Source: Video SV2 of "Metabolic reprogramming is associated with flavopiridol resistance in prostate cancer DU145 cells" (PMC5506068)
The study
The authors keep human prostate cancer DU145 cells in 400 nM flavopiridol (FP), a pan-cyclin-dependent kinase inhibitor, for weeks, and compare the cells maintained in the drug with untreated wild-type DU145 cells in growth, movement, metabolism and drug response.

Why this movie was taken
SV1 and SV2 are cited together where the paper compares the behaviour of FP-exposed cells with wild-type cells during adaptation to the drug. The caption says only "SV2" and the frames carry no label, so which condition this is remains unsure; untreated wild-type DU145 is the more likely, FP-exposed cells are possible. Single panel of transmitted-light time-lapse, apparently phase contrast, of cells in a culture dish; no fluorescent marker, so colours report nothing specific. Black bars at the sides are not part of the field. No clock or scale bar is visible, and the frame interval for this movie is not stated. The file has 1548 frames.

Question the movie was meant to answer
How do the cells in this culture look, move and divide over time?

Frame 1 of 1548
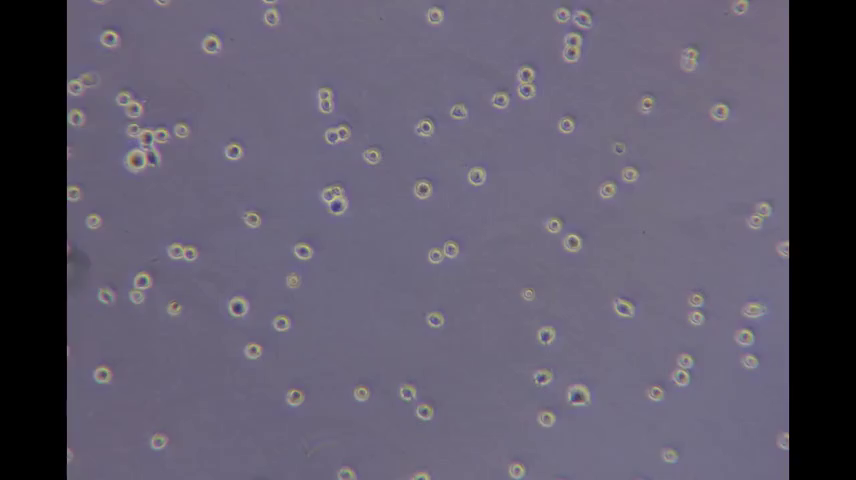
These DU145 prostate carcinoma cells appear to have been recently seeded and have barely begun to attach. Nearly all are round and phase-bright, as expected when cortical actomyosin tension holds a detached cell as a sphere. They lie sparsely, as singles, pairs and a few small clumps. A handful are lemon-shaped or angular, which probably marks the first integrin-based adhesions pulling on the cell edge.

DU145 is an adherent epithelial line. In culture, such cells normally engage matrix proteins on the dish, flatten as Arp2/3-driven actin pushes out lamellipodia, crawl, and then round up again to divide. Proliferation depends on cyclin-dependent kinases: CDK4/6, CDK2 and CDK1 drive the cell cycle, while CDK9 sustains transcription of short-lived messages. Flavopiridol inhibits several of these, so spreading, movement and division are the behaviours to follow, although this culture may well be the untreated one.

Because almost the whole population is round, roundness cannot identify mitosis here, and touching pairs may be incompletely dissociated cells rather than daughters. Cell size varies; the largest could be in G2, polyploid or fused, while a few small, dull, granular bodies are probably dying cells or fragments. Whether the round cells are viable will show in whether they spread.

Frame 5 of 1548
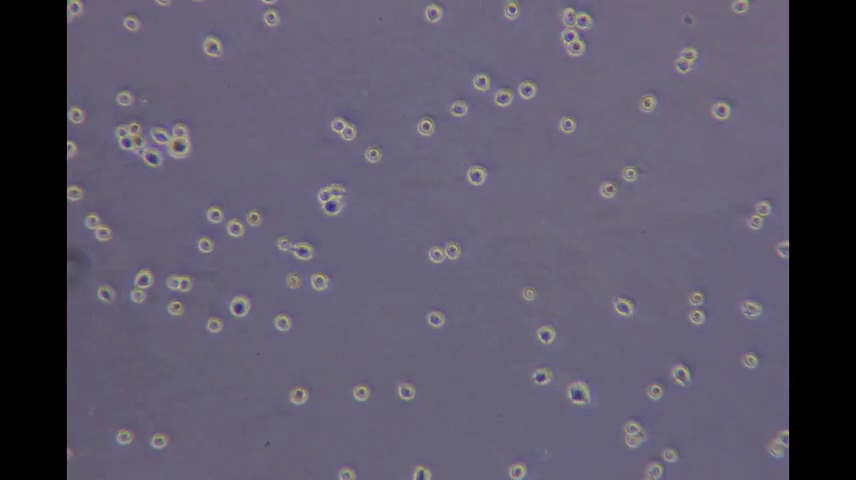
Many of these DU145 cells are still loose, while others are already held by the dish. A subset keeps almost exactly the same positions, including several perfectly round cells, so weak adhesion seems to come before visible spreading. Others vanish or appear many cell diameters from any obvious source, including a new loose group among the cells at left. Round cells without lamellipodia could hardly crawl that far in one step, so medium flow or continued settling probably carried them. The newcomers are therefore not evidence of division.

Some touching cells have also parted: one lower-right pair leaves a single cell, now more elongated, which supports loose contact rather than sister cells in at least some pairs. Among the cells that stayed, a nearby spindle-shaped one has become shorter and rough-edged, probably from early protrusion or blebbing as its cortex remodels. General flattening has not begun, so viability and drug condition remain unresolved.

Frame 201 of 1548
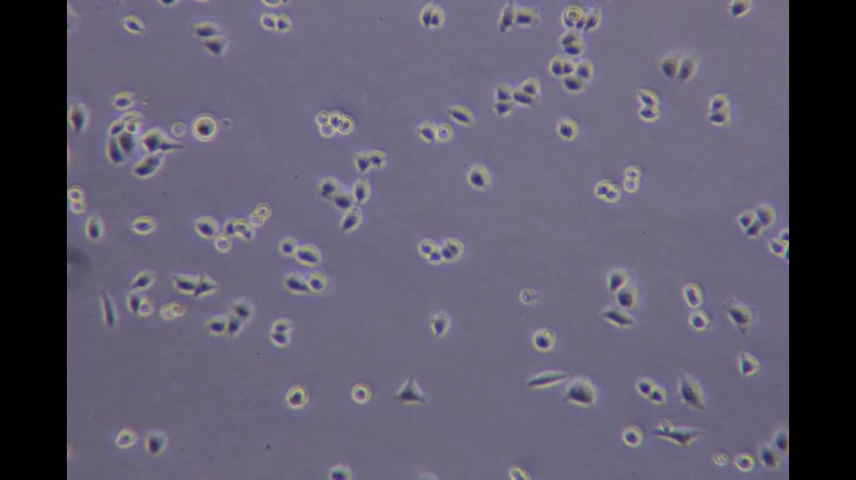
Most of these DU145 cells have proved viable: they have gripped the dish, flattened and begun dividing. Phase-dark bodies with angular, triangular or spindle outlines replace many bright spheres, consistent with integrin adhesions and actin-driven protrusion outpacing cortical rounding.

Numerous singles become pairs in place. One cell in the left-centre group elongates, rounds up, pinches into a doublet and becomes two cells, the sequence expected of mitosis and cytokinesis; here, pairing is good evidence of division. Daughters often stay touching, so small clusters grow locally, perhaps through cadherin adhesion as well as limited migration.

One very large cell in the upper-left clump spreads with a ruffled edge, stretches into a long spindle, then rapidly retracts into a sphere flanked by small bodies. This could be mitotic rounding or detachment; its next step should tell. A few cells remain round or become granular, perhaps failing.

Repeated divisions argue against complete CDK blockade, but fit either untreated or drug-adapted cells.

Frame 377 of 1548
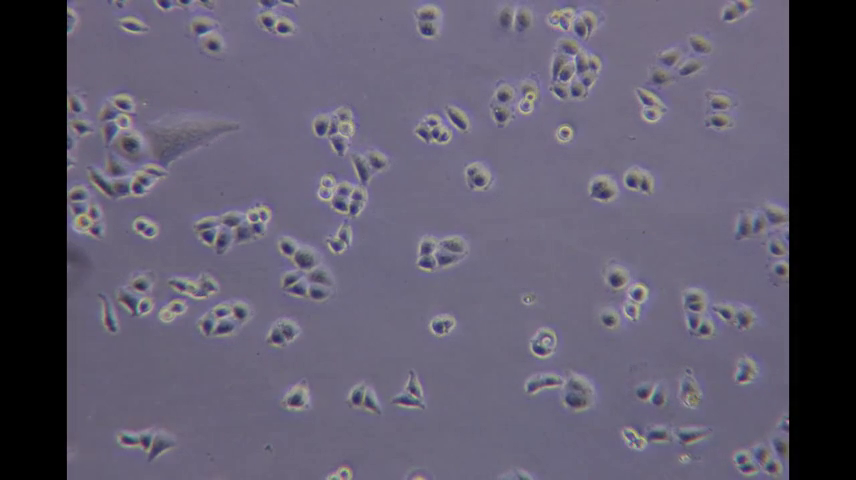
Small DU145 clones are now growing because daughters stay beside their sisters after repeated division. Below left-centre, a touching pair passes through bright rounded stages to become four flattened cells. A well-spread triangular cell near the bottom rounds up, then is replaced by two angular daughters, a clear mitosis with rapid re-adhesion. Many pairs have become compact clusters, probably held by cell-cell adhesion, with little long-range dispersal.

The giant sphere beside the upper-left clump was viable and tried to divide: it breaks into bright lobes, which draw out as two bodies joined by a thin bridge, then flow back into one cell that spreads as a huge thin sheet. Failed cytokinesis is therefore likely, leaving more than one nucleus; in fibroblasts, poor adhesion can block the final cut and the furrow may regress (PMC6702736). Size alone does not prevent success: another large cell near the bottom rounds, shows paired dark bands, probably separating chromosomes, and leaves two broad daughters pressed together.

At lower right, a lone cell divides and one daughter carries a bright ring-like inclusion from the first images after cleavage. Some cells stay rounded or turn granular, so loss accompanies growth. Ongoing division still does not settle the drug condition.

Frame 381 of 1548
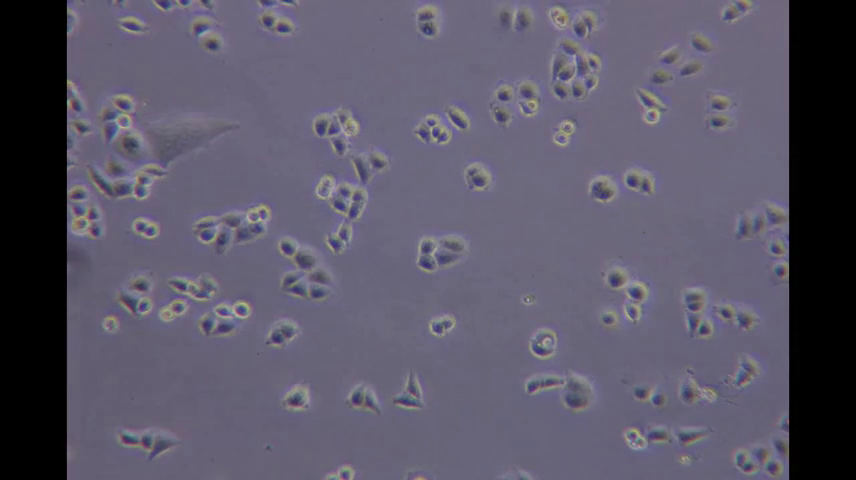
The culture keeps cycling, and one cell now passes through division almost step by step. A lone sphere in the upper right-centre lengthens, shows paired dark bands across it, probably separating chromosome masses, and then becomes two touching round daughters. Because anaphase and cytokinesis fit within two successive recorded images, the sampling interval is probably minutes rather than seconds. In the four-cell clone at lower left, one flattened member withdraws its edges and becomes a bright sphere, probably entering mitosis while still touching its sisters. Near the top, one cell of a bright pair has darkened and flattened before its partner, as daughters do when re-adhering.

Not all rounding means division. A slender cell at far left collapses abruptly into a small, granular sphere, which could be detachment, early death or mitotic entry. At lower right, granular material spreads from beside a cell that stays attached, probably debris from a dying neighbour. The giant sheet is unchanged, so it is stably adherent for now.

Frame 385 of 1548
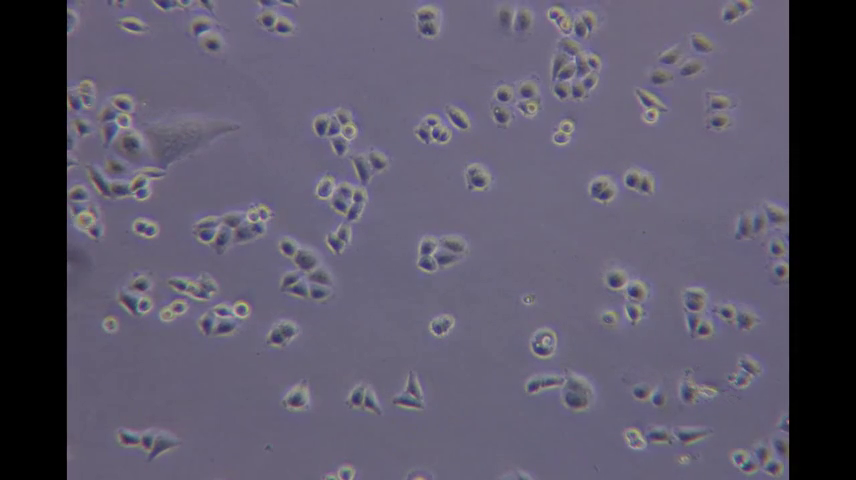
Division continues clone by clone, and cells reach different stages in this one recorded step. Near the top edge, a bright rounded cell lengthens into a constricted, lobed doublet beside its neighbours, probably anaphase and cleavage as an actomyosin ring pinches it. In the clone at the far left, a cell forms a large bright sphere among flatter sisters, consistent with mitotic entry. The sphere in the lower-left four-cell clone stays round, as expected if it is still aligning chromosomes, while the newly divided upper right-centre daughters remain touching and rounded.

At left-centre, a bright figure-eight doublet becomes one smooth oval. Its furrow was already deep several images ago, so the two daughters are more likely re-adhering pressed side by side than fusing, although a regressing furrow would look similar at this moment.

The small granular sphere at lower left neither divides nor respreads, making early death somewhat more likely. At lower right, the granular material has drawn out into a short bright spindle with a thin tail beside an attached cell, either tethered debris or a small damaged cell regaining a hold. The giant sheet holds its spread shape.

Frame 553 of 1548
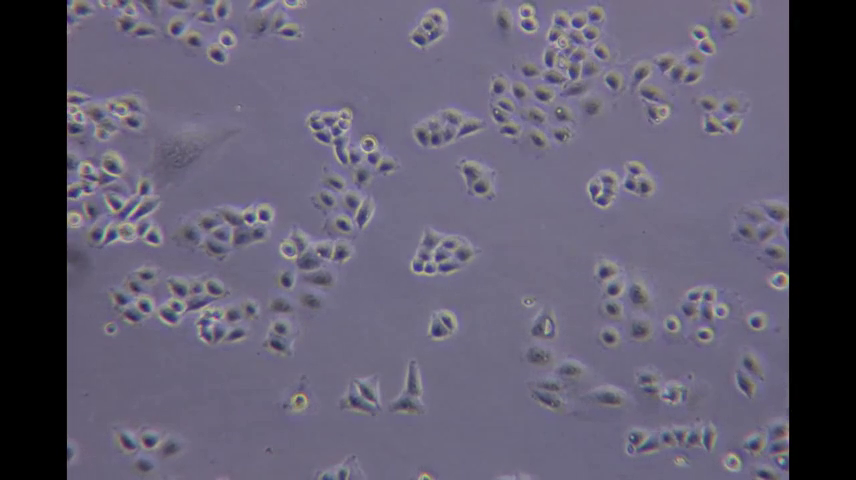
Most DU145 clones have gone through at least one more round of division, so the culture is still cycling. The central four-cell clone becomes a compact island of about eight as members round up and their progeny flatten in place. The rounded member of the lower-left clone was mitotic: two daughters soon settle beside its sisters, and further rounding follows.

Near the top, the small clone and the divided pair are absorbed into the taller neighbouring cluster. Growth and short-range crawling probably both contribute, since its cells are loosely spaced rather than sealed into an epithelial sheet.

Cycling is uneven. The two angular pairs near the bottom spread without clearly dividing, while the lone cell beside them shrinks into a bright sphere, either entering mitosis or detaching. The giant cell stays undivided, its thin margin pulling back from its neighbours. In the far-left clone, one granular sphere stays round throughout, for about forty recorded images, whereas neighbours pass from rounding to cleavage in a few; prolonged mitotic arrest or failing adhesion would fit. The lower-left granular sphere never respreads and ends small and dull, strengthening the case for death.

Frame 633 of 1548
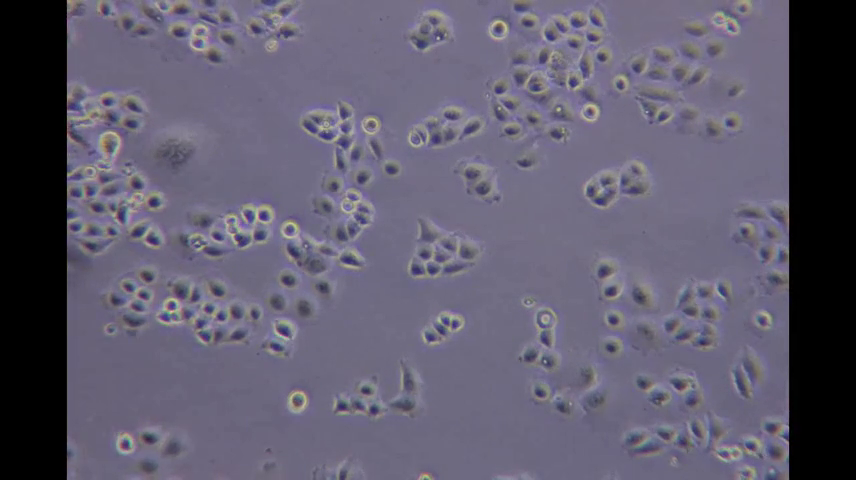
Cycling is still active, and DU145 cells that earlier lagged now divide. In the left angular pair near the bottom, members round, one forms a tight doublet, and four cells flatten in its place, so that pair was slow rather than arrested; its right-hand neighbours remain spread. The isolated pair below the central island likewise rounds and becomes a short row of four, supporting sister cells that share cycle timing. At lower right, one sphere cleaves into daughters that quickly re-adhere.

The giant cell holds its long tail for most of the interval, then retracts into a compact granular mound. Actomyosin contraction after rear adhesions release could explain this, as could early mitotic rounding or loss of adhesion. Beside it, a large cell of the upper-left clone also rounds, into a bright teardrop.

The far-left granular sphere, round for so long, comes loose between two recorded images and lodges against the left-centre clone without ever dividing, so failing adhesion or death now fits it better than delayed mitosis. The lone bottom sphere still lacks daughters, making prolonged mitosis or failing adhesion likelier than normal division.

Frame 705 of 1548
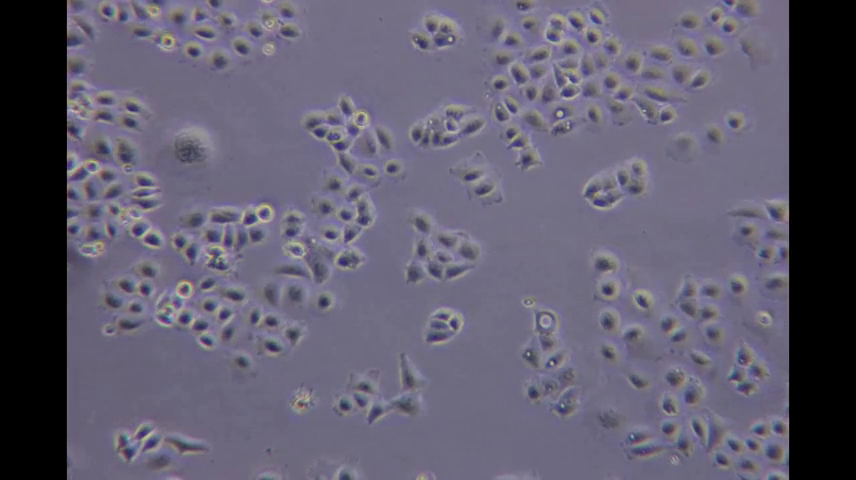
Large and lagging DU145 cells now diverge in fate. The lone bottom sphere, rounded for so long without daughters, erupts into granular blebs and becomes a spiky, bristling body. Early apoptosis is possible, but vigorous blebbing of a weakly attached living cell would look the same, so its fate is open. In the upper-left clone, the large bright teardrop beside the giant cell breaks into several lobes, then resolves into two conspicuously large daughters that flatten side by side. That favours division, rough but two-way, of a large and possibly polyploid cell.

Sister timing recurs: the spindle-shaped pair at lower right rounds up together, cleaves, and quickly becomes four angular cells. The short row of four below the central island packs into a compact block without dividing, probably as cell-cell adhesion maximises contact.

Division and short-range crawling fill the gap between the upper-right clusters, which now merge. The giant cell stays a granular mound, rounder and more compact, with neither division nor respreading; slow loss of adhesion or unusually slow mitotic rounding would both fit.

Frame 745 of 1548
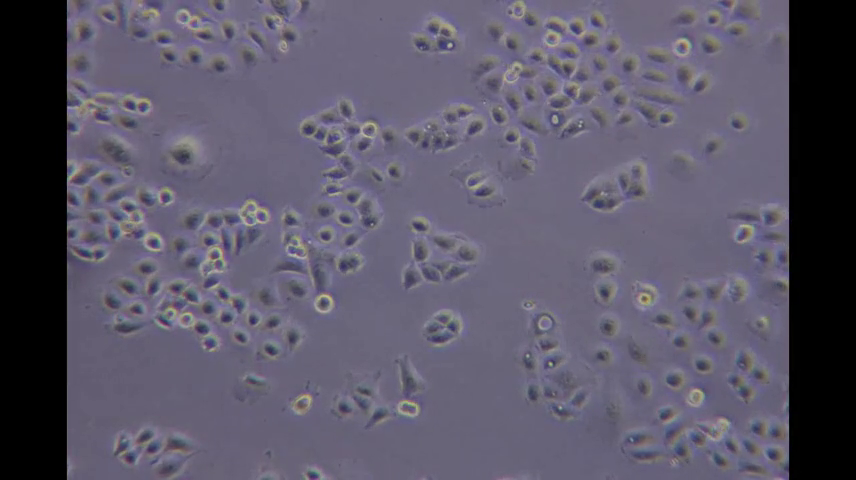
DU145 cells keep dividing, and sister timing recurs. At the edge of the left-centre clone, a cell joins its already round neighbour as a second sphere; both then cleave into four bright daughters, presumably sisters with matched cycle phase. Below them, a dark irregular body rounds into an oval and cleaves in two while another bright cell lies against it. The three lobes are therefore one ordinary division beside a neighbour rather than a multipolar one.

Division is less clean in large cells. The two big daughters in the upper-left clone lose the boundary between them and end as one broad, mottled body, so they have probably fused back through incomplete cytokinesis, though close overlap is possible. In the lower-right group, a large sphere becomes lobed, then a doublet, then one sphere over a flattening body, probably one daughter spreading before the other.

The giant cell keeps contracting: its dark core narrows to about two-thirds of its earlier width, leaving a faint, thin skirt. The spiky bottom cell has become a smooth bright oval, so its blebbing was reversible. In the lagging pair beside it, one cell has rounded into a short doublet, probably dividing.

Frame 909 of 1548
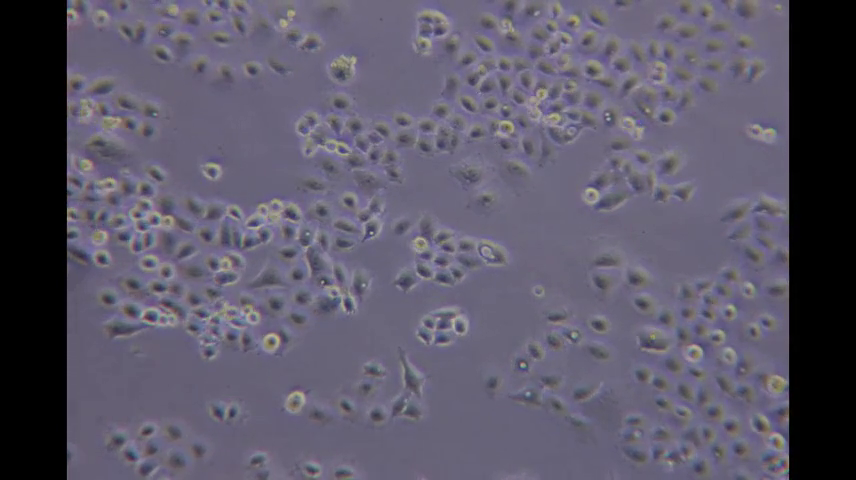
DU145 growth continues while the giant cell fails. It finishes rounding within one recorded step, stays a smooth bright sphere for over twenty images without dividing, then blebs, comes loose, lodges beside the top clusters, elongates and turns granular. Mitotic catastrophe, apoptosis or simple loss of adhesion would fit, but it takes hold again, so death is not shown.

Smaller cells fare better. The lone flat cell at lower left rounds up and leaves two daughters, and the doublet in the lagging bottom pair resolves into two angular cells beside their undivided neighbour. The compact block below the central island gains cells, so its earlier packing was a pause between divisions. New progeny and short-range crawling also extend the upper bridge between clusters.

Not all movement is local. The cell with the ring-like inclusion leaves the lower-right group and crawls across open ground to the central island's edge, about four cell widths in some eight recorded images. There it rounds, briefly looks double and respreads with its inclusion, perhaps a vacuole or an engulfed cell.

The bottom bright cell remains rounded without daughters, while granular fragments appear within the left-centre clone, probably local death.

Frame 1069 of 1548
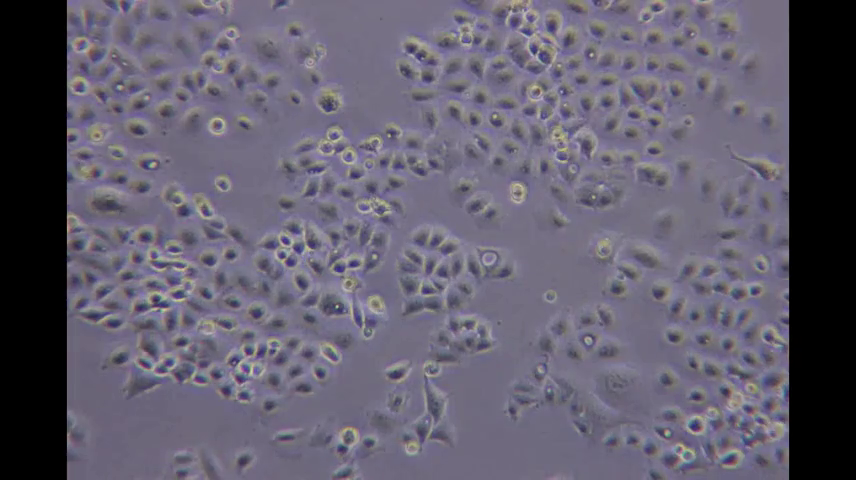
Proliferation is carrying these DU145 clones toward one another, and lost cells do not offset the gains. The lone cell in the left-hand gap rounds up, cleaves into a tight doublet and separates, one daughter flattening before the other. Several members of the loose lower-right group round up almost together, then flatten into more cells. The central island gains progeny in place and nearly meets the dividing block below. At the very end the field turns by about seven degrees in one step, so that shared displacement is not migration.

Division still fails in places. A sphere at the lower edge of the left-centre clone stays round for a long time, becomes lobed, then granular, probably a delayed mitosis ending in faulty division or death. Right of centre, a large flat cell rounds up, leaving fine retraction fibres around it, and has not cleaved. The giant cell's mass stays anchored with a thin, spiky margin, neither dividing nor flattening, so whether it is dying remains open. Very large, thin cells lie near the right centre and lower right; polyploidy after failed cytokinesis is possible, but I did not see them form.

The ring-like inclusion persists in a cell that remains spread, so it is tolerated, whether vacuole or engulfed neighbour.

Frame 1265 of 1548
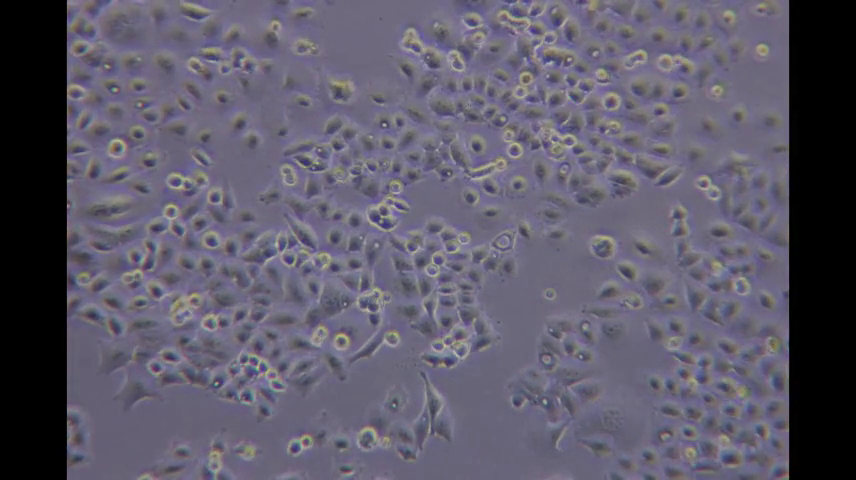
DU145 proliferation and short-range crawling are closing the gaps between clones. The central island fuses with the block below it and meets the left-centre clone, with members rounding and dividing along the seams. Its cells become more stretched and irregular, so it loses its compact outline. Many bright spheres and doublets in the upper cluster show that crowding has not stopped cycling. At lower right, a broad flat cell rounds, cleaves into a bright doublet and leaves two daughters that flatten in turn. The very large, thin cell beside it stays spread around a coarse granular centre and does not attempt division.

Failure persists elsewhere. Right of centre, the large cell that rounded earlier stays up for the whole interval, bristling, shrinking and swelling without cleaving; neighbours finish rounding and cleavage in a few images, so mitotic arrest or failing adhesion is likely. Within the left-centre clone, a lobed body remains bright and becomes granular, probably blebbing or dying, while two three-lobed figures nearby could be multipolar divisions or overlapping daughters.

The stretched pair near the bottom does not divide, and the ring-like inclusion persists in its spread host.

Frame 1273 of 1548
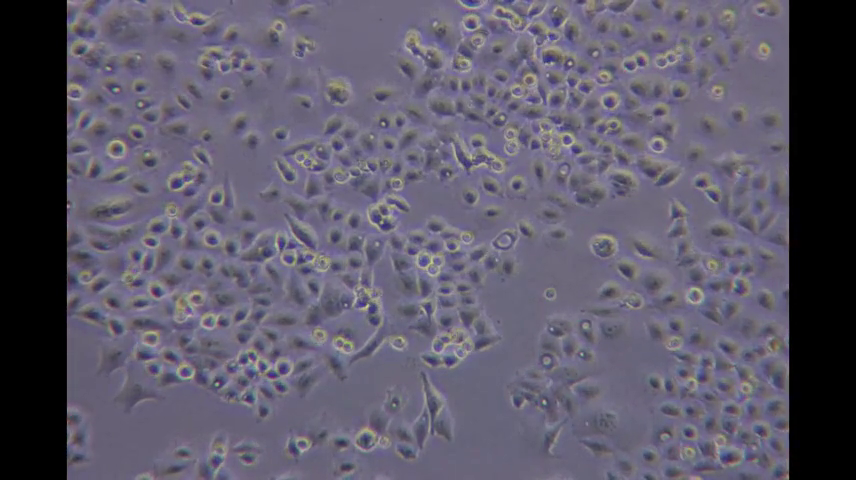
The left-centre clone is still dividing rapidly, with death alongside. At its lower edge, a sphere lengthens and cleaves within one or two recorded steps, and its daughter pair then turns on its axis. The neighbouring doublet is left with one visible sphere, probably because one daughter flattened first. Several cells along the lower margin round up, presumably entering mitosis, while a cell at the upper seam rounds and becomes a doublet.

Division is not always clean: a peanut-shaped doublet near that seam loses its waist and flattens as one long body, so its furrow may have regressed, though tightly overlapping daughters could look the same.

On the clone's inner edge, a multilobed figure erupts into irregular granular blebs. That favours apoptosis in at least part of it over the multipolar division I considered earlier. The large cell right of centre stays round, fitting mitotic stalling, while the lower-right giant remains flat and undivided.

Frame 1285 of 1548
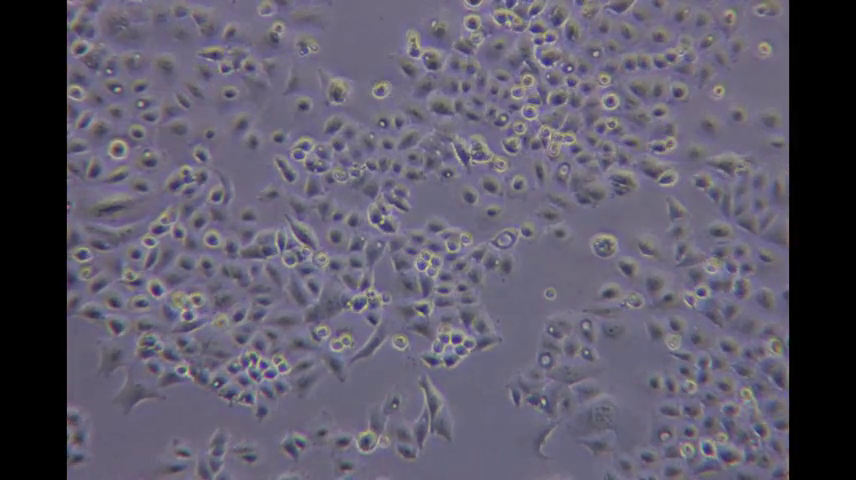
These DU145 cells complete several divisions quickly, while a few large rounded ones make no progress. At the lower margin of the left-centre clone, a sphere cleaves into a doublet and one daughter flattens before the other. Two spheres in the right-hand clones also become pairs that are already darkening as they re-adhere. That supports my reading of the earlier vanished sphere as a flattened daughter. New rounding continues: a flat cell in the upper gap turns bright and oval, probably entering mitosis.

Other outcomes are less orderly. A rounded cell near the same lower margin becomes a dark, lobed cluster, which could be an abnormal division or blebbing. Nearby, a bright sphere is replaced by a smaller granular body, favouring death. The eruption on the clone's inner edge gathers into compact rounded bodies, so apoptosis is less certain than I suggested; transient blebbing could contribute.

The large sphere right of centre remains undivided, strengthening mitotic delay, although failed adhesion remains possible. The lower-right giant stays thinly spread and undivided.

